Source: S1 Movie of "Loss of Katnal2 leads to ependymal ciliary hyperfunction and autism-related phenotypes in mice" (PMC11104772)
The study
The authors make mice lacking Katnal2, a protein linked to autism, and compare them with wild-type mice in behaviour, brain ventricles, synapses, gene expression and the motile cilia of the ependymal cells that line the ventricles.

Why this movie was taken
It is an example of the high-speed recordings used to measure ciliary beating frequency. It shows a wild-type mouse (P28-42) only; no mutant is shown. A live 250 µm coronal slice containing the lateral ventricle was imaged at 37°C with a 60× oil objective on an inverted microscope. The image is greyscale and no fluorescent marker is described. Single panel. Images were acquired at about 1,000 frames/s; the printed clock runs from 0.003 to 1.000 s over 300 frames, so about 3.3 ms per movie frame. A scale bar is drawn, but its length is not stated for this movie. The frames carry no labels naming structures.

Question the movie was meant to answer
What do the cilia of the lateral ventricle's ependymal layer do over one second, where in the field is there movement, and is there any rhythm that could be measured?

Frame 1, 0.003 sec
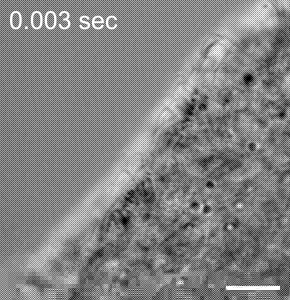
The wall of a mouse lateral ventricle is seen here edge-on: a sheet of ependymal cells separates brain tissue from the fluid-filled lumen, the smooth region beyond the tissue edge. In mature mice most of these cells carry a tuft of dozens of motile cilia, each built on a 9+2 microtubule axoneme and anchored by a basal body. Axonemal dyneins burn ATP to slide neighbouring doublets, and because the doublets are tethered, sliding becomes bending. Coordinated, polarized strokes push cerebrospinal fluid along the wall. At 37°C ependymal cilia typically beat at tens of hertz, so sampling every 3.3 ms should catch several points per stroke. The recording asks whether this wild-type wall beats, where, and with what rhythm; Katnal2's role cannot be tested without a mutant.

At this instant the wall is intact and continuous. A pale fringe lines its luminal side, crossed in places by fine, curved dark lines that are probably cilia or small tufts caught mid-stroke, most clearly on the upper wall. Contrast is unlabelled, so part of the pale band could be an optical edge effect. Dark granules cluster just beneath, probably organelles or droplets in ependymal cytoplasm; the rounder bodies deeper in should serve as still references. One frame cannot show beating.

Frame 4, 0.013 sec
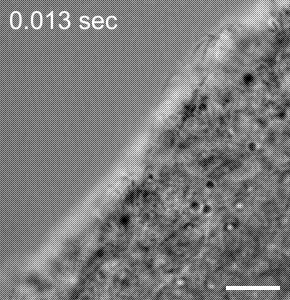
The ependymal cilia are beating: within 10 ms the tuft on the upper wall swings outward and along the wall. Its cilia start as a tight dark arc hugging the surface, then progressively separate into several fine curved shafts reaching farther into the lumen. Dynein-driven doublet sliding probably powers this bending, and the spreading suggests that neighbouring cilia are slightly out of phase. Farther down the wall, shafts that crossed the fringe disappear as they move or leave focus. The round bodies deeper in the tissue hold their positions, so the slice itself is not drifting.

One correction: much of the dark granular texture under the fringe rearranges within milliseconds, too fast for ordinary organelle transport, so part of it is probably overlapping cilia or their bases, while a few steady spots may be organelles.

No cilium has clearly completed a return, so this is part of a cycle; neither its period nor which stroke is effective can be read yet.

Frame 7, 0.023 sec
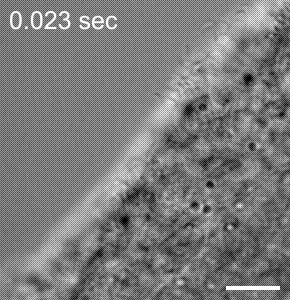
The upper tuft's ciliary bend continues down the wall, away from where the shafts first fanned out. The long curved shafts thin out and leave their original place over about 7 ms. By 0.023 s a row of short, roughly parallel shafts crosses the fringe farther down, a few tips reaching into the lumen. These could be the same cilia carried through their stroke, or a neighbouring tuft entering its own. A small lag between neighbours, as in the metachronal waves of other ciliated epithelia, would look similar, and 10 ms cannot separate the two.

Faint curved shafts also appear above the original tuft, and dark ones flicker at the top of the wall, where its surface turns away, so cilia at different sites are probably at different phases. The dark line at the tuft's base disappears while round bodies deeper in stay fixed, supporting a ciliary origin for part of that texture. Cilia at the lower granular cluster are moving too: faint shafts shift along the inner side of the fringe there, though its outer edge stays still.

The starting tight arc has not returned after 20 ms, so a full cycle probably takes longer, suggesting a rate below about 50 Hz.

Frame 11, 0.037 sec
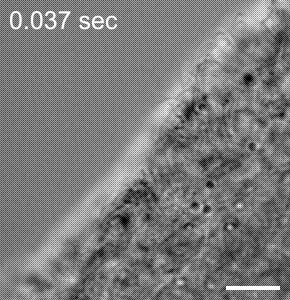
The upper tuft's cilia are bending again for their return, though the beat has not yet closed. The short parallel shafts bunch together and disperse by about 0.030 s, with a few thin tips still out in the lumen. At 0.033 s a long, shallow arc lies along the surface, and by 0.037 s it is more rounded. It resembles the opening arc but sits clearly farther down the wall, so it is probably the bend of cilia part-way through their return, or of neighbours below, rather than the first shape restored. No site I can follow has recovered its opening pattern after about 34 ms, which would put the rate below roughly 30 Hz.

Farther down, fine dark striations sharpen just inside the fringe from 0.033 s, and the granular patch on the mid-wall rearranges into short lines. Cilia there are probably beating too, seen against their own cells, so motility extends well beyond the upper tuft. At the lower cluster, slender shafts slant along the inner side of the fringe at 0.033-0.037 s, while its outer edge stays still. The round bodies deeper in remain fixed.

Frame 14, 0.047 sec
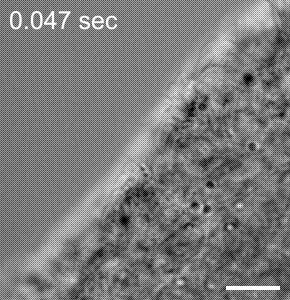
Some of the wall's cilia have now completed a beat. Over the dark patch just below the upper tuft, and at the wall's top bend, the pattern of shafts at 0.047 s closely repeats the one at 0.007 s. That is 40 ms, or about 25 Hz, known only to the nearest 3.3 ms step. Higher on the tuft the beat is slower. An arc tightens on the surface by 0.040 s and opens by 0.043-0.047 s into curved shafts slanting out into the lumen, in the same order of shapes as at the start, but farther down the wall. The opening arc's own place has not regained its shape after 44 ms, so cilia there probably beat below about 23 Hz. Neighbouring cilia may therefore not share one period.

Cilia at mid-wall are active too, apparently at another phase. The fringe beside the granular patch was smooth but now carries fine speckles and short rows of dots, while striations farther down fade. The dots are probably shafts crossing the focal plane or overlapping as they swing from their cell into the lumen. Below the lower cluster, faint shafts continue to move along the inner side of the fringe; its outer edge does not. Deeper bodies stay fixed.

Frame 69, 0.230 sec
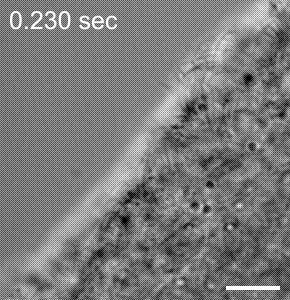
The ependymal cilia are still beating about 180 ms later, with no sign of stopping: the wall is intact, the upper tuft again spreads fine curved shafts into the lumen, and the deeper bodies have not moved.

Fluid next to the wall is moving too. From about 0.13 s a small particle, first blurred and then sharpening, drifts through the lumen beside the lower wall, down the wall and toward it. By 0.230 s it has travelled about half a scale-bar length in the last 80 ms. One particle could be settling, but this is the first hint of flow.

The latest cycle gives a clear order of events. From 0.210 to 0.223 s a dark bend climbs the upper tuft, and by 0.230 s the tuft fans out much as it did near 0.180 s. That puts this tuft's period near 50 ms, about 20 Hz, while the dark patch just below repeats in 40 ms, or 25 Hz.

The climb means the first downward movement was only part of the cycle. It could be each cilium's return bend, or successive neighbours bending in turn. Fine arcs now also appear higher on the wall. The outer edge of the lowest fringe stays still.

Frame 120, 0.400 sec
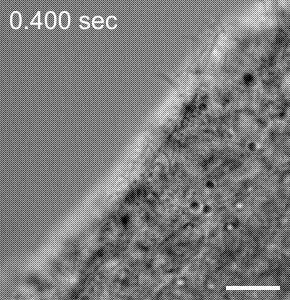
The ependymal wall is still beating at 0.400 s with no visible slowing: bent shafts fill the mid-wall fringe, a few tips project into the lumen above, and the deeper bodies stay fixed.

The particle in the lumen keeps moving down the wall and closer to it, about one scale-bar length between 0.230 and 0.327 s, roughly twice as fast as before. It passes through focus and is lost against the lower wall. It speeds up and slows down every 40-60 ms or so, near the beat period. Cilia-driven flow, strongest close to the surface, would explain both, though one particle cannot exclude other currents.

Curved shafts appear beside the lower granular cluster by 0.363 s, along mid-wall at 0.367 s, and around the upper tuft at 0.373-0.377 s. Speckles return at mid-wall by 0.390 s and arcs by 0.400 s. The upper tuft and the dark patch below it repeat about every 40-43 ms, or 23-25 Hz.

This upward sequence spans several shaft lengths, too far for one cilium. Phase lags between neighbours would give it, but the two halves of the lower cluster repeat at different intervals, near 37 and 50 ms, so sites this far apart probably drift in and out of step by chance. Any metachronal order would be local. The outer edge of the lowest fringe stays still.

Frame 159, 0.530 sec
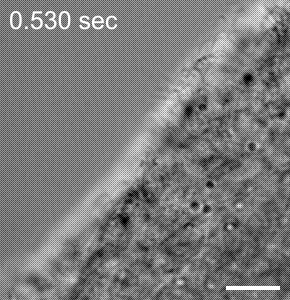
The ependymal cilia have kept beating for another 130 ms with no visible loss of vigour, and the latest beat starts to separate the two halves of the stroke. From 0.480 to 0.500 s, bent cilia of the upper tuft appear progressively higher on the wall. From about 0.503 to 0.513 s, longer, straighter shafts swing out and lean down the wall; by 0.520 s they have left the upper fringe, and a hooked bend re-forms by 0.523 s. A brief extended sweep and a longer bent phase would fit an effective stroke down the wall, the way the particle drifted, and a recovery up it. Out-of-plane motion and neighbouring cilia make this tentative.

So part of the upward progression I put down to separate sites may be recovery bending. Similar dark bends at 0.487 and 0.530 s give 43 ms, about 23 Hz, within the 20-25 Hz seen in this tuft so far.

Short shafts cross the fringe beside the lower granular cluster at 0.520 s, and faint longer ones move along its inner side just below. The outer edge of the lowest fringe still shows no beating, while deeper bodies stay fixed.

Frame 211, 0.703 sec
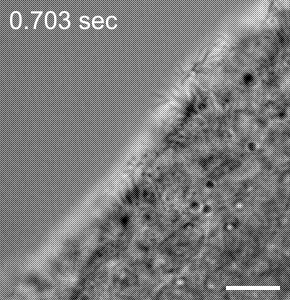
The ependymal cilia have kept beating for another 170 ms or so with no visible loss of vigour, and the wall is unchanged. Short oblique shafts line the mid-wall below the upper tuft at 0.660 s and again at 0.703 s, giving a cycle there of about 43 ms, or 23 Hz.

Cilia at the two sites are out of step. Mid-wall shafts are distinct until about 0.670 s, then blur while the upper tuft bends from 0.677 to 0.693 s. They sharpen again by 0.703 s, as the upper shafts straighten along the surface. Since different sites have shown different periods, such offsets need not mean a fixed metachronal lag: cells that each keep their own rate would move in and out of step like this.

Fine parallel lines also cross the tissue inside the fringe at 0.660-0.667 s, then fade while the round bodies stay fixed. They are probably cilia on a tilted part of the wall, seen over or under the cells. Cilia at the lower granular cluster also keep changing shape, and faint shafts just below it move along the inner side of the fringe. The outer edge of the lowest fringe remains still.

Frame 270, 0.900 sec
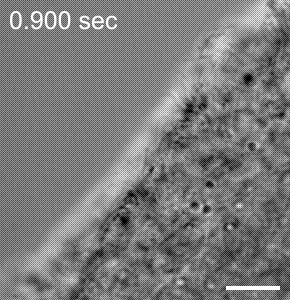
The ependymal cilia are still beating after another 200 ms, over an intact wall with its deeper bodies fixed. Hooked cilia high on the wall are present at 0.857 s and again at 0.900 s, a period of about 43 ms, or 23 Hz. A compact dark body at the mid-wall cell edge, probably bundled cilia seen end-on, is present at both times as well. It also darkens near 0.840 and 0.887 s, so more than one group of cilia probably passes there and it is not a clean clock.

The stroke is uneven, as I suspected. From about 0.863 to 0.877 s, extended shafts of the upper tuft sweep down the wall until they lie along it. From about 0.880 s the bends climb the wall until 0.900 s. A quick extended sweep and slower bent return fit effective and recovery strokes. Flow is therefore probably driven down the wall, which agrees with the one particle that drifted that way earlier.

A beaded dark line edges the cells just below the lower granular cluster at 0.863 s and again at 0.900 s, 37 ms apart, or about 27 Hz. Cilia folded against their surface would explain it. Faint longer shafts beat along the inner side of the fringe below; its outer edge is still.

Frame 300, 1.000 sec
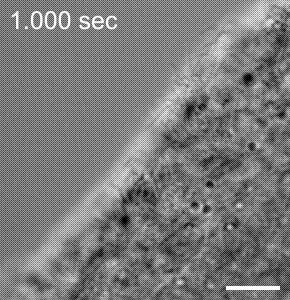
The ependymal cilia finish the second still beating, with no visible loss of vigour and no drift of the deeper bodies. The upper tuft repeats its uneven stroke: bends climb the wall from about 0.957 to 0.977 s, extended shafts stand into the lumen at 0.983-0.993 s, and by 1.000 s slender shafts lie along the wall farther down. This strengthens the case for slower bent recovery and quick effective sweep, in the direction the particle drifted earlier.

The compact mid-wall bundle passes at about 0.923-0.930 s, rising along the cell edge, and again at 0.967-0.977 s. That interval is about 43 ms, or 23 Hz, but its spacing from the mark at 0.900 s is shorter, so overlapping groups probably share the spot.

The beaded edge below the lower cluster returns near 0.937 and 0.973-0.977 s, close to its earlier 37 ms interval, and is gone by 1.000 s, supporting folded cilia rather than fixed granules. The other half of that cluster repeats near 50 ms. This wild-type wall thus has measurable rhythms, roughly 20-27 Hz, that differ between neighbouring sites. Faint shafts also beat along the inner side of the lower fringe, while its outer edge stays still, perhaps because that pale band is partly optical.

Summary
Ependymal cells line the mouse lateral ventricle and carry tufts of motile 9+2 cilia. In these, axonemal dyneins slide tethered doublet microtubules, which bends the shaft. From 0.003 to 1.000 s the wall beats without visible loss of vigour, while deeper bodies stay fixed, so slice drift does not explain the motion.

In the upper tuft, bends climb the wall in about 20 ms, then straighter shafts sweep down it more quickly (0.480-0.520, 0.863-0.900 and 0.957-1.000 s). This fits a slower recovery and a quick effective stroke. A single particle in the lumen drifts down the lower wall and toward it between about 0.13 and 0.33 s, reaching roughly ten scale-bar lengths per second. That is the direction of the effective stroke, though one particle cannot prove cilia drive it.

Neighbouring sites keep different rates for the whole second, so there is no single wall-wide rhythm and probably no fixed phase lag along the whole wall.

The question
The movie answers it. Ependymal cilia beat from the wall's top bend through the upper tuft and mid-wall to the lower granular cluster, and faint longer shafts beat just below that. The outer edge of the lower fringe and the deeper tissue show no resolved strokes.

A rhythm is present and sampling is fast enough to measure it. Cilia high on the upper tuft beat at about 20-21 Hz; those lower in the tuft, over the dark patch below it and at the top bend at about 25-26 Hz; mid-wall mainly at about 23 Hz; and the two halves of the lower cluster at about 20.5 and 26.5 Hz. One second separates rates only to about 1 Hz. High-speed video gave a mean of 36 Hz in rat ventricle slices at 37°C (PMC3555703), and in mouse lateral ventricle a slow class below 30 Hz has the widest stroke (PMC5651853), so these rates fit the slow class. Nothing here tests Katnal2.

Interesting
1. Adjacent tufts keep separate rates. In the zebrafish nose, beat frequency also falls into stable patches, which limits synchrony to local groups (PMC9940908); individual mouse cells may set their own rate in the same way. Confidence is high for the site difference, low for the cellular cause. Labelling cell borders while mapping frequency would test it.

2. At the mid-wall cell edge a dark mark recurs at uneven intervals. Activity there contains rhythms near 17-18 and 22-23 Hz, so two overlapping groups of cilia would make the spacing uneven without any cilium beating irregularly. Confidence is moderate. Tracing single labelled cilia would settle it.

3. The particle speeds up and slows down roughly every 40-60 ms, close to the beat period, and moves faster nearer the wall. Pulsed pushing by the cilia would explain this. Confidence is low with one particle; many beads tracked with the cilia would test it.

4. The pale outer edge of the lower fringe stays still while shafts beat along its inner side. The band may be partly optical, or cilia there may be sparse or out of focus. Confidence is high that it is still, low about the cause. Refocusing through the slice, then staining for acetylated tubulin, would distinguish these.

